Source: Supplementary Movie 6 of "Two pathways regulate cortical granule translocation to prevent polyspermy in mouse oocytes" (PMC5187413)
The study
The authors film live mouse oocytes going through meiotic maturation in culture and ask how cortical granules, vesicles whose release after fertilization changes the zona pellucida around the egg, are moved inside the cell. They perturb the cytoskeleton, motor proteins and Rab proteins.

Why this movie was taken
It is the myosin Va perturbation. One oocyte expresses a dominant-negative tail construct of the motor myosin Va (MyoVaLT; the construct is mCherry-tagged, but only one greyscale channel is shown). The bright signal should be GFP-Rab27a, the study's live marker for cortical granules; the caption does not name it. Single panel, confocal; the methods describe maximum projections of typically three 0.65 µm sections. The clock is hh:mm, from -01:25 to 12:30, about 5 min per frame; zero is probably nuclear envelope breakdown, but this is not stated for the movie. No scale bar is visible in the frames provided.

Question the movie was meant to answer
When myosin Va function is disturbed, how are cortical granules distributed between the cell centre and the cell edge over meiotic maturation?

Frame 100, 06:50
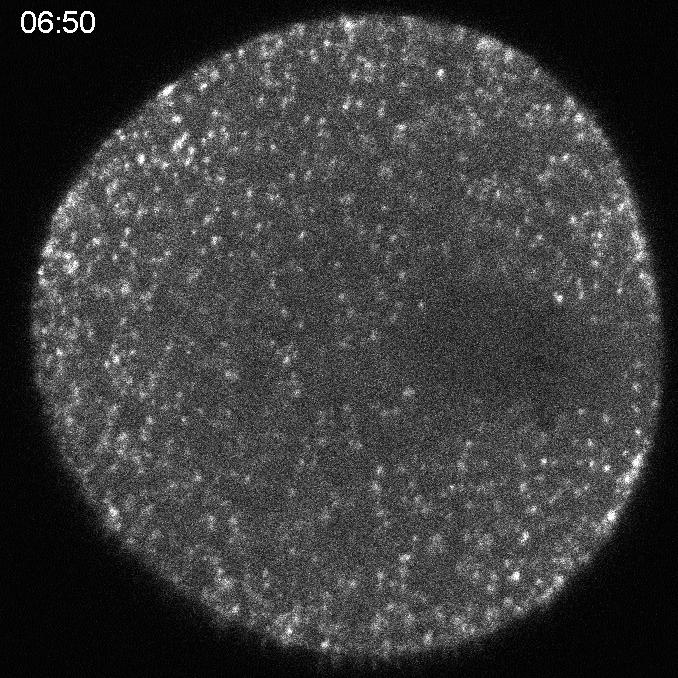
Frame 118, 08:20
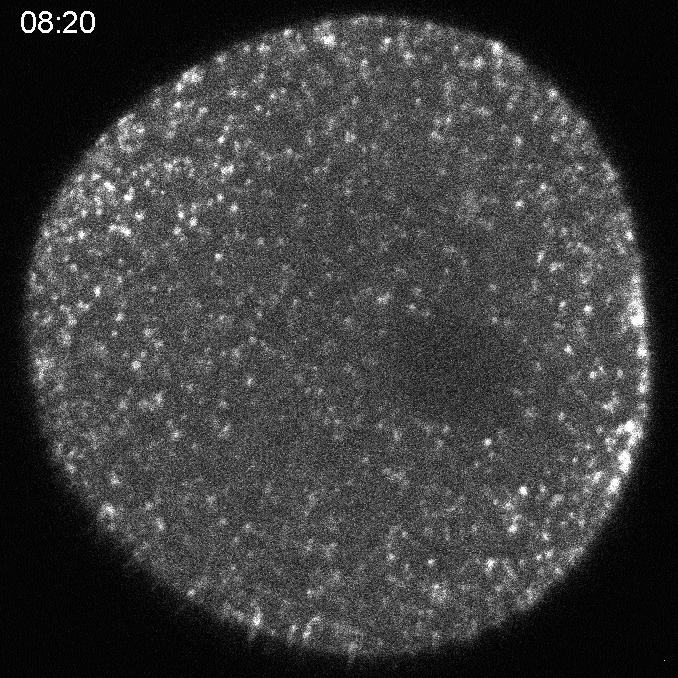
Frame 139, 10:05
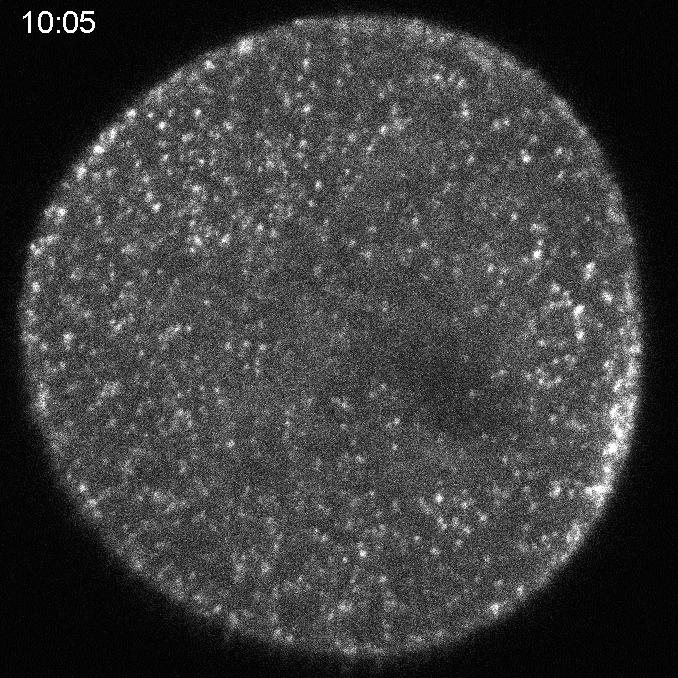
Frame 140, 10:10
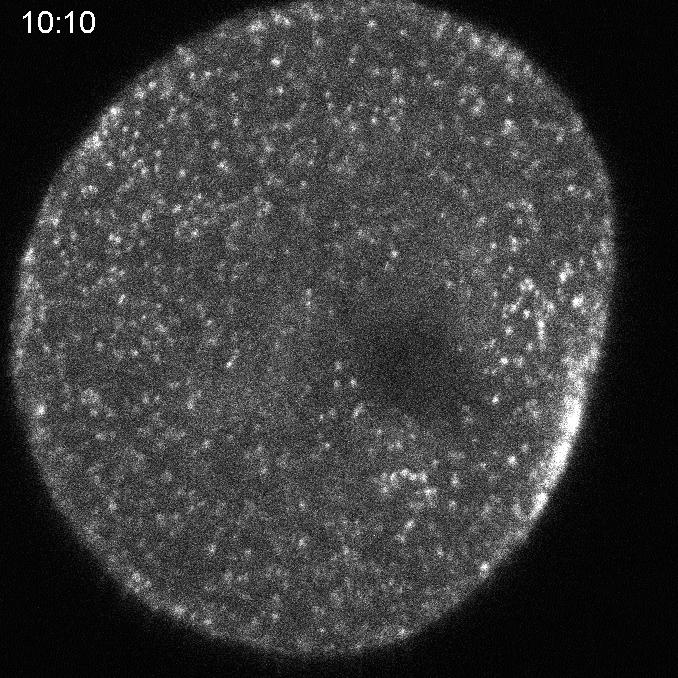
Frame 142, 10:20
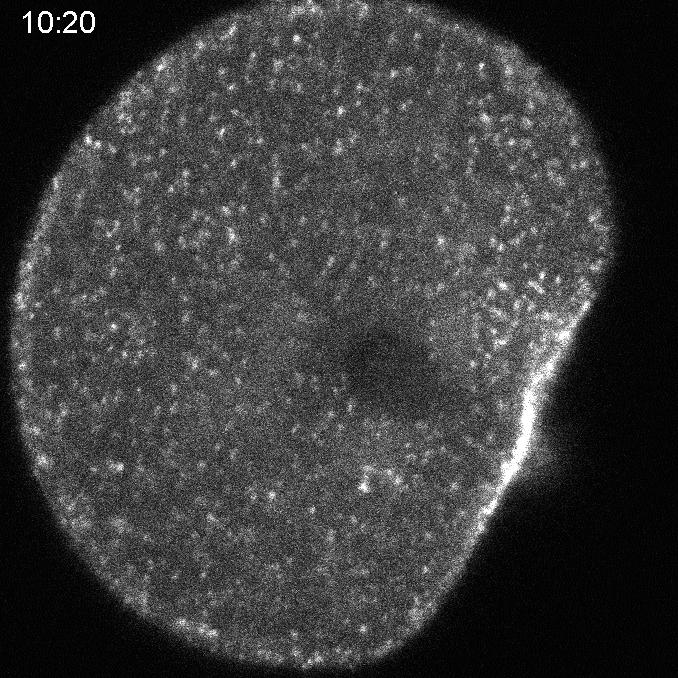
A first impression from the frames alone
A granule-rich cortical cap builds at the future division site two to three hours before contraction. Frames: from about 07:15 granules fill the cortex facing the zone. By 08:20 to 10:05 this is the brightest, most continuous rim in the cell, while the opposite side loosens. The same stretch flattens and contracts at 10:10. In the control the cortex beside the spindle clears, so polarity looks inverted here. Inference: signals from nearby chromosomes may thicken actin and capture granules through a route that does not need myosin Va, while the clearing step fails because the spindle is too far away. Alternatively, cytoplasmic flow may sweep granules to this side. A tilt of the cell that brought covered cortex into the section is the main competing reading.

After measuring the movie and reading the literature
Cleared egg edge refills with granules before division
In one mouse oocyte with disturbed myosin Va, the stretch of cell edge facing the spindle first loses its cortical granules, then refills from both sides and becomes the most granule-rich edge of the cell about two hours before it contracts, although a modest tilt of the cell cannot be excluded.

This rests on one oocyte, and the decisive tests (3D stack, actin and DNA labels, a second MyoVaLT cell) cannot be run here. Within that limit the cap is real in the pixels, but its history differs from the first reader's account.

From about frame 70 a granule-poor gap lies on the right-hand edge facing the spindle region, as a normal cortical granule-free zone would. At frames 82-98 a chromosome plate is visible with a dark area inside it and a paler cleared area towards the cortex (that this is the spindle is inferred from shape). So clearing did begin.

Between frames 95 and 117 (06:25 to 08:15) the gap closes from both flanks. The same cortex then overshoots: rim signal rises from 1.21 to 1.88 times cytoplasm, the rest falls from 1.29 to 1.15, and the whole-rim mean barely changes from frame 100. The cap exceeds every earlier arc of equal width in frames 66-96 (1.89-1.96 against at most 1.64). At 10:10 to 10:20 the cortex flattens at -15 degrees, within the cap, and the polar body leaves there.

In the control the gap widens from about frame 80 to 134, yet granules also mass beside the extrusion site within minutes of anaphase. Granules at a division site are ordinary; the early timing and the refilling of a cleared patch are not. None of the five other movies, all other conditions, has a comparable sector rise before anaphase (0.69 here, at most 0.36 elsewhere).

The main worry is tilt. The dark zone withdraws, shrinks and loses its plate view as the cap forms, and the rim outside the cap dips slightly in similarity at frames 94-112. Against a large roll, the outline keeps its orientation, and the rim pattern persists (9-frame r at least 0.72), whereas the control's visible roll drives the same measure to -0.15. A modest tilt remains possible. Spindle rotation letting granules refill polarised cortex fits best, as inference; meiosis II oocytes show particles drawn to polarised cortex, but flow could not be measured here.

The paper's MyoVaLT plot averages the rim and ends near 6.5 h; its text and the supplementary figures for this experiment do not show the event. Free-zone formation by redistribution, furrow exocytosis and free-zone loss after Rab6a knockdown are known. Closure with overshoot was not found, though older subscription papers could not be searched.

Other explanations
1. Tilt or roll carries the clear zone out of a thin section (typically three 0.65 um planes) and its collar in; about 0.3. For: spindle view changes at these frames; a round clear patch leaving the section would also close as a V; small rim dip at frames 94-112; control sector enrichment beside its gap reaches 1.44. Against: a roll in the control destroys the rim pattern, here it persists; cap (1.89-1.96) exceeds every earlier arc in the section (1.64), though a brighter patch out of section cannot be excluded; the same section later passes through the contraction.
2. Cytoplasmic streaming as driver: a sub-case of the best explanation, untested because 5-min pairs decorrelate.
3. Ordinary furrow accumulation starting early: a sub-case also. For: control piles granules at the division site at anaphase. Against: here it starts about 2-3 h before shape change.
4. Bleaching, saturation or scaling; below 0.05. A focus change cannot be fully separated from rival 1.
5. Failure ever to clear, as the first reader suggested; rejected, a gap forms.

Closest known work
PMC3228701 (opened, passages): nearest. The free domain over the meiosis I spindle forms mainly by redistribution with a dense border, and granules are released in the furrow at polar body extrusion. Left as new: the free domain closing again and overshooting into a cap before contraction, in 1 oocyte. PMC5187413 (opened): same marker; control free zone; no late MyoVaLT cap. PMC4814827 (opened, passages): Rab6a knockdown gives intact or discontinuous granule layers instead of the free domain in fixed oocytes; loss of the domain is thus known, closure after formation is not shown. PMC8448345 (opened, passages): particle flow to polarised cortex in meiosis II; no granule result found. PMC6531442 (opened, word search): no match. PMC4503529 (abstract only): pig, sirtuin inhibition blocks actin cap and free domain.

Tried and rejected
Flow by tile matching: recovers an imposed 8 px shift, but real 5-min pairs correlate only 0.24-0.39 with no consistent direction, so no flow claim. In-plane rotation: no outline shift. Large roll: test validated on the control's roll, not found here, but a small rim dip remains (a check already hinted at it, 18-frame r 0.70 and 0.72 at closure). Saturation and bleaching: not the cause. Rim spot counts are noisy; only the facing-sector average agrees with intensity, and single values reach 4.1-4.5 during the cap. Angles after frame 143 not used because the cropped top and polar body distort the mask. Kymographs timed out in a check and were finished in a check.

